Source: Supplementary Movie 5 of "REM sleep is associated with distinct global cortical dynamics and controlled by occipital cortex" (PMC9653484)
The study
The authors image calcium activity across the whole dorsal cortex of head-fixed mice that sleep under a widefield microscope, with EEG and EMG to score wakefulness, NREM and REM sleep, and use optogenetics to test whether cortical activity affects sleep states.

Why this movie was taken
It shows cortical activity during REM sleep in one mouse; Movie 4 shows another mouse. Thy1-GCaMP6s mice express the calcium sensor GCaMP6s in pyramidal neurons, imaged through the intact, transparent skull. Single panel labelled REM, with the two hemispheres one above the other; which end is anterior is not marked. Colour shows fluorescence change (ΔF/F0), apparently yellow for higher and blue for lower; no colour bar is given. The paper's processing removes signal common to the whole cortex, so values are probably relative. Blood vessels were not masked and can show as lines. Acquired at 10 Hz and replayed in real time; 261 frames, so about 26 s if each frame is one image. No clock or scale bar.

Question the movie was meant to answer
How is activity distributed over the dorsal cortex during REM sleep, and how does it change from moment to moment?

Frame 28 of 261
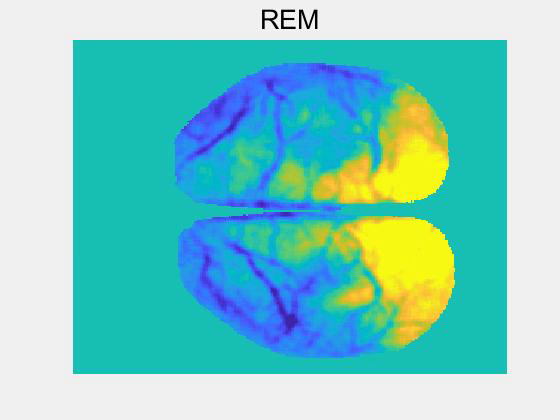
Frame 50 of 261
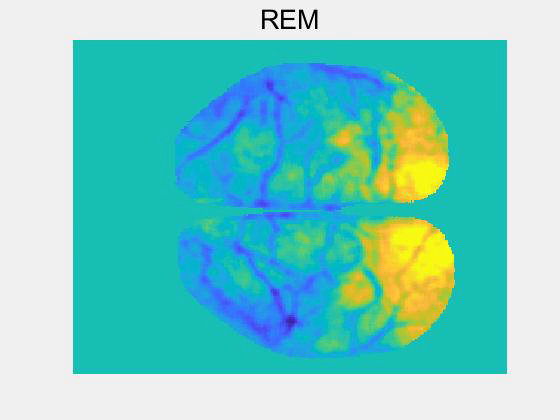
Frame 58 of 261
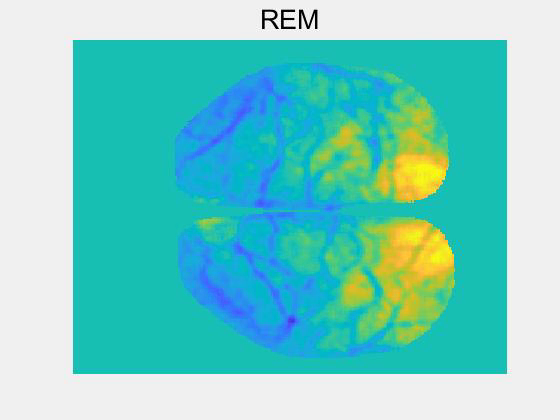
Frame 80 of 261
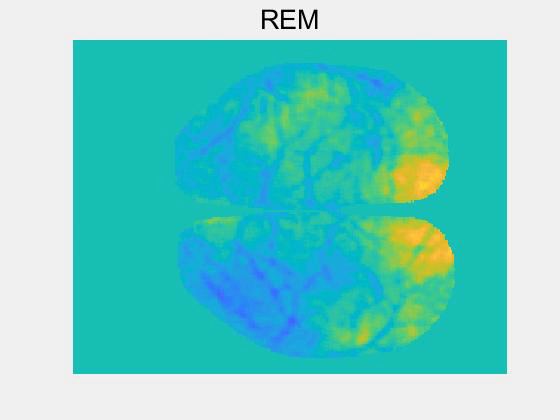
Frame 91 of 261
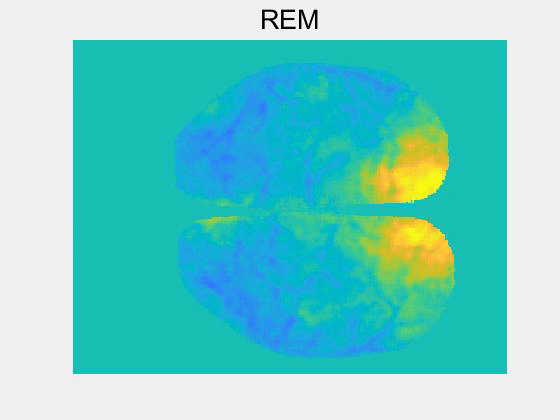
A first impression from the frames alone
Posterior REM activity seems to have two modes: a narrow medial strip and a wide occipital-parietal field. Seen: in frames 28-50 and 200-221 the active field fills medial and lateral occipital cortex and reaches parietal cortex. In frames 134-176 a narrow medial strip is strong for several seconds while lateral occipital cortex is near or below average; in the partner it is clearly low at frames 164-171. Lateral occipital cortex then joins within a few tenths of a second, by frame 183. Inference: the retrosplenial circuit can run without most of visual cortex and sometimes recruits it, so these are not just strong and weak versions of one map. The modes could correspond to tonic and phasic REM, or to different hippocampal and thalamic drives. The strip may simply be the above-threshold part of a weaker pattern, and subtraction and display clipping affect the comparison.

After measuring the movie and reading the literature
Dreaming-sleep brain strip widens gradually, without two modes
During REM sleep in mice, calcium signal at the back of the cortex is sometimes a midline strip and sometimes spreads sideways over visual cortex, but in the two movies tested this fits a gradual change at least as well as two distinct modes, and the paper already describes the spread.

In this mouse the REM-sleep signal sits over the back of the cortex and changes width. For several seconds it is a strip along the midline, over retrosplenial and medial occipital cortex; at other times it also covers lateral visual cortex in both hemispheres. Decoding the colours confirms the reader's frames: lateral cortex is about 0.6 of display maximum in frames 28-50, about zero in 134-163, slightly negative in the lower hemisphere in 164-171, and about 0.4 by 183-200. Parietal cortex takes part only weakly. In frames 175-183 the strip brightens while lateral cortex rises, so visual cortex does not join an unchanged strip. Across three movies, a strip run ended within a second before only 4 of 11 assessable wide episodes.

Are these two modes? The ratio looks two-peaked, but a single continuum does the same: modelling lateral cortex as a linear function of the medial signal plus slow noise gives at least as two-peaked a ratio in 72% of surrogates for Movie 5 and 91% for Movie 4. Thus 0 of 2 movies tested show two clusters beyond a continuum. The lateral signal alone is borderline two-peaked, and with two to five wide episodes per movie, discrete modes are unsupported, not excluded.

The claim that the strip is not a dim copy of the wide map survives only tentatively. At similar medial level, lateral cortex was -0.05 or 0.32 in Movie 4, and 0.07 or 0.38 in the less well matched Movie 5. But 25 of 29 low frames in Movie 4 come from one stretch, and vessel contrast also differs between the matched sets. Hidden whole-cortex signal, neural or vascular, may therefore explain part of the difference. Without data from before global-signal removal, nothing here shows that the retrosplenial circuit runs without visual cortex.

The tonic/phasic idea cannot be tested in Movie 5, which has no eye or EEG trace. In Movie 3, lateral signal rose after 7 of 10 eye deflections and medial after 6. Lateral beyond medial rose in 6 of 10, and most of its mean comes from one event at REM onset. No separate lateral link is established.

The source paper gives the main event. It states that activation often spreads from retrosplenial cortex, draws strip-then-wide sequences in Fig. 4c and, for two other mice, in Supplementary Fig. 13, and ties stronger activity to phasic REM in Supplementary Fig. 12. In what I opened there is no test of whether visual cortex varies separately; several other figures were read only as captions. That residue is modest.

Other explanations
(1) Two discrete modes, about 15%. For: dwell times of seconds, borderline bimodality of lateral signal, Movie 5 residual with medial<0.85 (delta BIC 9). Against: continuum surrogate p 0.72/0.91, Movie 4 residual delta BIC -8, intermediate frames (48 in Movie 5, 95 in Movie 4 with medial>0.4). Two to five wide episodes per movie give low power.
(2) Phasic/tonic REM drives the wide phase, about 40%, compatible with a graded response. For: the paper reports higher PC1-REM in phasic REM and after eye movements; in Movie 3 lateral rose after 7 of 10 eye deflections (mean 0.19), medial after 6 of 10 (mean 0.17). Against: lateral beyond medial rose in 6 of 10, two of these by under 0.05, and its mean falls from 0.09 to about 0.03 without the first event, which is at REM onset and outside the frames used for the random comparison, so the p values (0.001, 0.03, 0.013) are too favourable; lateral was already rising before the events (0.12 at -1.6 s to 0.26 at -0.4 s); theta/delta does not track the residual (r -0.03).
(3) Global-signal removal shapes the narrow/wide difference, about 30% as a large contributor. For: frame mean is held near zero; vessel contrast differs between the matched sets (0.122 vs 0.255; 0.085 vs 0.180) and predicts lateral at fixed medial (partial r 0.55, 0.62); a midline sinus ROI follows lateral at r -0.91 and -0.75. Removal was by regression and may act differently on each pixel. Against: the matched-level difference map resembles visual cortex by eye.
(4) Haemodynamics or movement, about 15% as main cause. For: large blood-volume changes in REM, vessel contrast changes. Against: 0.8 s ramp; untested without 405 nm data.
(5) Above-threshold part of one fixed scaled map, about 5%: negative intercept in 4 of 4 movies argues against it, although clipping and mean subtraction also affect the intercept.

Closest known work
Nearest: PMC9653484 (source, opened): same narrow-to-wide pattern, described as spreading from the RSP and linked to phasic REM. What is left beyond it is only a negative test of two modes in two movies and a tentative sign that lateral visual cortex varies at similar medial level. PMC8219679 (opened at passages): rats, hippocampus-RSC theta causality peaks in phasic REM; same idea of episodic retrosplenial interaction, no cortex-wide maps in passages read. PMC7758068 (opened at passages): large vascular changes in mouse REM; an artefact source, not the same finding. PMC8615877 (abstract only): human fMRI, visual cortex activation locked to rapid eye movements. PMC10602053 (abstract only): mPFC and phasic REM events. Recalled, not tested: a 2022 Nature Neuroscience paper on two-stage (quiet/active) REM in mice; two searches did not return it, and it could lower novelty further.

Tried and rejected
Ratio bimodality alone (confounded by the negative intercept and clipping). Raw ratio mixture in the other movies: Movie 3 favours one cluster (BIC 66 vs 74), Movie 2 slightly two (54 vs 51). A bend in the lateral-medial relation: R2 0.83 to 0.86 (Movie 5), 0.65 to 0.71 (Movie 4), 0.46 to 0.53 (Movie 3), 0.65 to 0.71 (Movie 2), small and possibly caused by medial clipping. Rise/fall hysteresis: lateral 0.15 vs 0.21 and 0.08 vs 0.16, untested. Theta/delta: r -0.03 with the residual. In Movie 5, unequal matching (0.65 vs 0.73) explains about 0.09 of the 0.31 lateral difference. No significance test that respects episodes was run on the matched sets, and single clipped pixels were not removed from them. ROIs were placed by hand without the atlas; 'medial' includes medial visual cortex. Digitised PC1 agreed with my medial ROI at r 0.92 within one sample. No repeated frames.

